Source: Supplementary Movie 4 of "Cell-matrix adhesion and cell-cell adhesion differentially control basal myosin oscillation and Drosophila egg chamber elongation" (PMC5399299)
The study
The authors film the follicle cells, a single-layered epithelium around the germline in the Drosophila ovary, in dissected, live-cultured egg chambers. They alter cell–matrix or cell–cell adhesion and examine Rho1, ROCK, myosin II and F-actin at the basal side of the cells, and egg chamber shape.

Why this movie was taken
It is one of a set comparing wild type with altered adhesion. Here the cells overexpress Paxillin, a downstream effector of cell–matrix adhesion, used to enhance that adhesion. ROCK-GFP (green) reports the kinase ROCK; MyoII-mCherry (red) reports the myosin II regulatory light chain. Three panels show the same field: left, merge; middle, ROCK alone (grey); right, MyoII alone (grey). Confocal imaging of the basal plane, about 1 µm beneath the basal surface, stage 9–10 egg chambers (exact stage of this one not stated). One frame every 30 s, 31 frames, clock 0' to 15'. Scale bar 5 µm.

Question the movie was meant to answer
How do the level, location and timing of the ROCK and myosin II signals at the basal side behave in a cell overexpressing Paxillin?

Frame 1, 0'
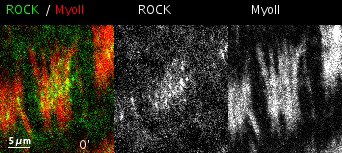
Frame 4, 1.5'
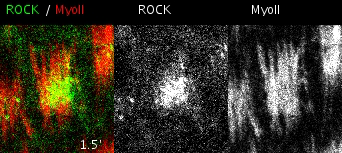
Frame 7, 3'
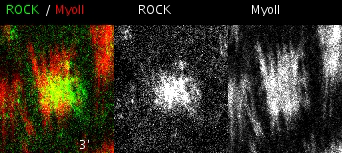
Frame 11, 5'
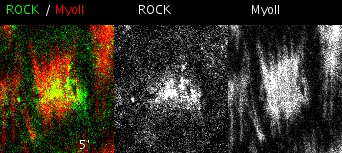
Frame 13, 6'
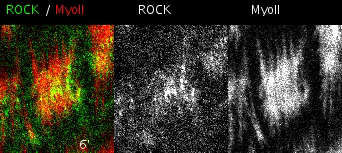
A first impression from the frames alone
A small fixed ROCK focus sits outside the pulsing zone and outlasts both surges. Seen: a compact ROCK spot, sometimes drawn into a short arm, recurs in nearly the same place from the first frames, through the first surge (clear at 3'-5'), through the low phase (5.5'-9') and as a narrow arm at 13.5'-15'. The medial patch meanwhile grows, breaks up and regrows. The notes mention an arm now and then but not its persistence. Inference: the cell may have a stable ROCK docking site, for example on one edge bundle, an adhesion or a junction-linked spot, separate from the exchanging medial pool. Such a site could seed later surges. It could also be an out-of-plane structure or a membrane fold.

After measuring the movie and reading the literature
A ROCK spot stays put through myosin pulses
In one fly egg-chamber cell with extra Paxillin, a small patch of the kinase ROCK keeps its place on one contractile bundle for all 31 frames (15 minutes) while the main ROCK cloud rises, falls and rises again; it is one of four such fixed sites in the field and nothing yet shows that it is a special docking site or depends on Paxillin.

What cannot be answered comes first: this movie has one plane, no adhesion or membrane marker and no photobleaching, and it is the only Paxillin movie. What the spot is, and whether Paxillin matters, is untested.

What is seen is firm. In this one cell a compact ROCK focus is present in 31/31 frames, above a background null every time, and a free peak search returns it to within 0.16 µm across and 0.45 µm along the fibres. The best of 695 background positions passes a comparable detector in only 32% of frames. The focus is about 0.8 by 1.8 µm, drawn out along the fibres; the late 'arm' is the same signal lengthened. Drift and detector pattern do not account for it.

The first reader's description needs three corrections. The spot lies outside the bright ROCK patch but on the contractile array, on the flank of one myosin bundle about 3 µm inside its end. It is not alone: of the 16 strongest ROCK peaks, four are equally fixed, one on the same bundle and as bright. And it is not clearly independent of the pulse: same-time correlation with the medial patch is near zero, but it follows the patch of 3.5-4 minutes earlier with r 0.75-0.79 (p 0.04-0.06, barely two cycles). Its brightness also tracks the right neighbour, so a focal change may contribute. Leading correlations are negative, against seeding.

The simplest account is uneven ROCK binding along a nearly static array. Fine ROCK texture keeps 0.49 of its one-minute correlation after eight minutes and myosin 0.58. Wild-type ROCK keeps 0.08, rising to 0.35 after correcting for movement, so much of the contrast is stillness. The same detector finds one fixed focus in registered wild type and none in the integrin, talin or E-cadherin RNAi movies (1 of 4). Against a purely bundle-density account, fine ROCK and myosin patterns match weakly. An adhesion is less favoured because wild-type Talin lies mainly at array ends. A fold along the neighbouring slit remains open.

The source paper prints stills of this cell (Fig. 2d) without marking or discussing the spot. The nearest work describes basal ROCK as mobile, recovering with a 15 s half-time; if that holds here, the site persists while its molecules exchange, as shown for Rok at embryonic junctions. This is a real but modest observation, from one cell.

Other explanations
1) Adhesion-associated ROCK (about 13%). For: Paxillin overexpressed; WT Talin-GFP streaks are elongated and persistent (texture correlation 0.67 at 0.5 min, 0.20 at 12.5 min). Against: Talin lies mainly at array ends, the focus is about 3 µm inside on a bright myosin segment. No adhesion marker here.
2) Fold, slit edge or out-of-plane structure (about 15%). For: borders a MyoII-dark slit; one focal plane. Against: the slit is deepest near 9' (ratio 0.24; 0.37-0.87 in frames 1-11), yet the focus is present from frame 1. But the slit was also partly present in frame 1 (0.37), so this is weak. Not excluded.
3) Vesicle or aggregate (about 3%). Against: elongated and fixed; the dots in talin/E-cadherin RNAi are not fixed by the same detector (0 of 16 peaks in each).
4) Noise, detector pattern or bleed-through (about 1%). Background texture correlation 0.02-0.11; best of 695 background positions 32% of frames.
5) Focal or scaling change shaping the brightness: focus correlates with right neighbour ROCK (r 0.61, circular-shift p 0.03) and left (0.54, p 0.17). Affects the time course, not existence; it competes with the delayed-follower reading.

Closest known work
Nearest: PMC5865161 (opened, passages): same tissue and reporter; ROCK starts at the junction, flows inward, recovers with a 15 s half-time. Left as new: a fixed ROCK focus on one bundle over 15 min, one cell; no fixed foci in the passages read.
PMC7008249 (opened, passages): Rok held at particular membrane sites by longer residence while exchanging. Same principle; apical junctions of the embryonic placode, not stress fibres.
PMC4759631 (opened, passages): faint basal Flw-YFP puncta on actomyosin filaments at S9; phosphatase, not ROCK; persistence not given in the passages.
PMC11001887 (opened, passages): basal stress fibres linked to focal adhesions at both ends; no ROCK foci in passages.
PMC7263567 (opened, passages): integrins and basal actomyosin; no ROCK passage found.
Searches covered titles and abstracts of open papers only.

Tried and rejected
Noise peaks: rejected. Drift: at most 0.5 px. Detector pattern: rejected. Only fixed site: rejected, 4 in the field. Outside the array: rejected, on a bundle. Independence of the pulse: not established, lagged r 0.75-0.79. Seeding: not supported. Unique to Paxillin: rejected in strict form, 1 fixed focus in registered WT; persistence contrast shrinks from 0.08 to 0.35 versus 0.49 on registration. Earlier wording 'about ten others' replaced by the stricter count of 4 fixed.

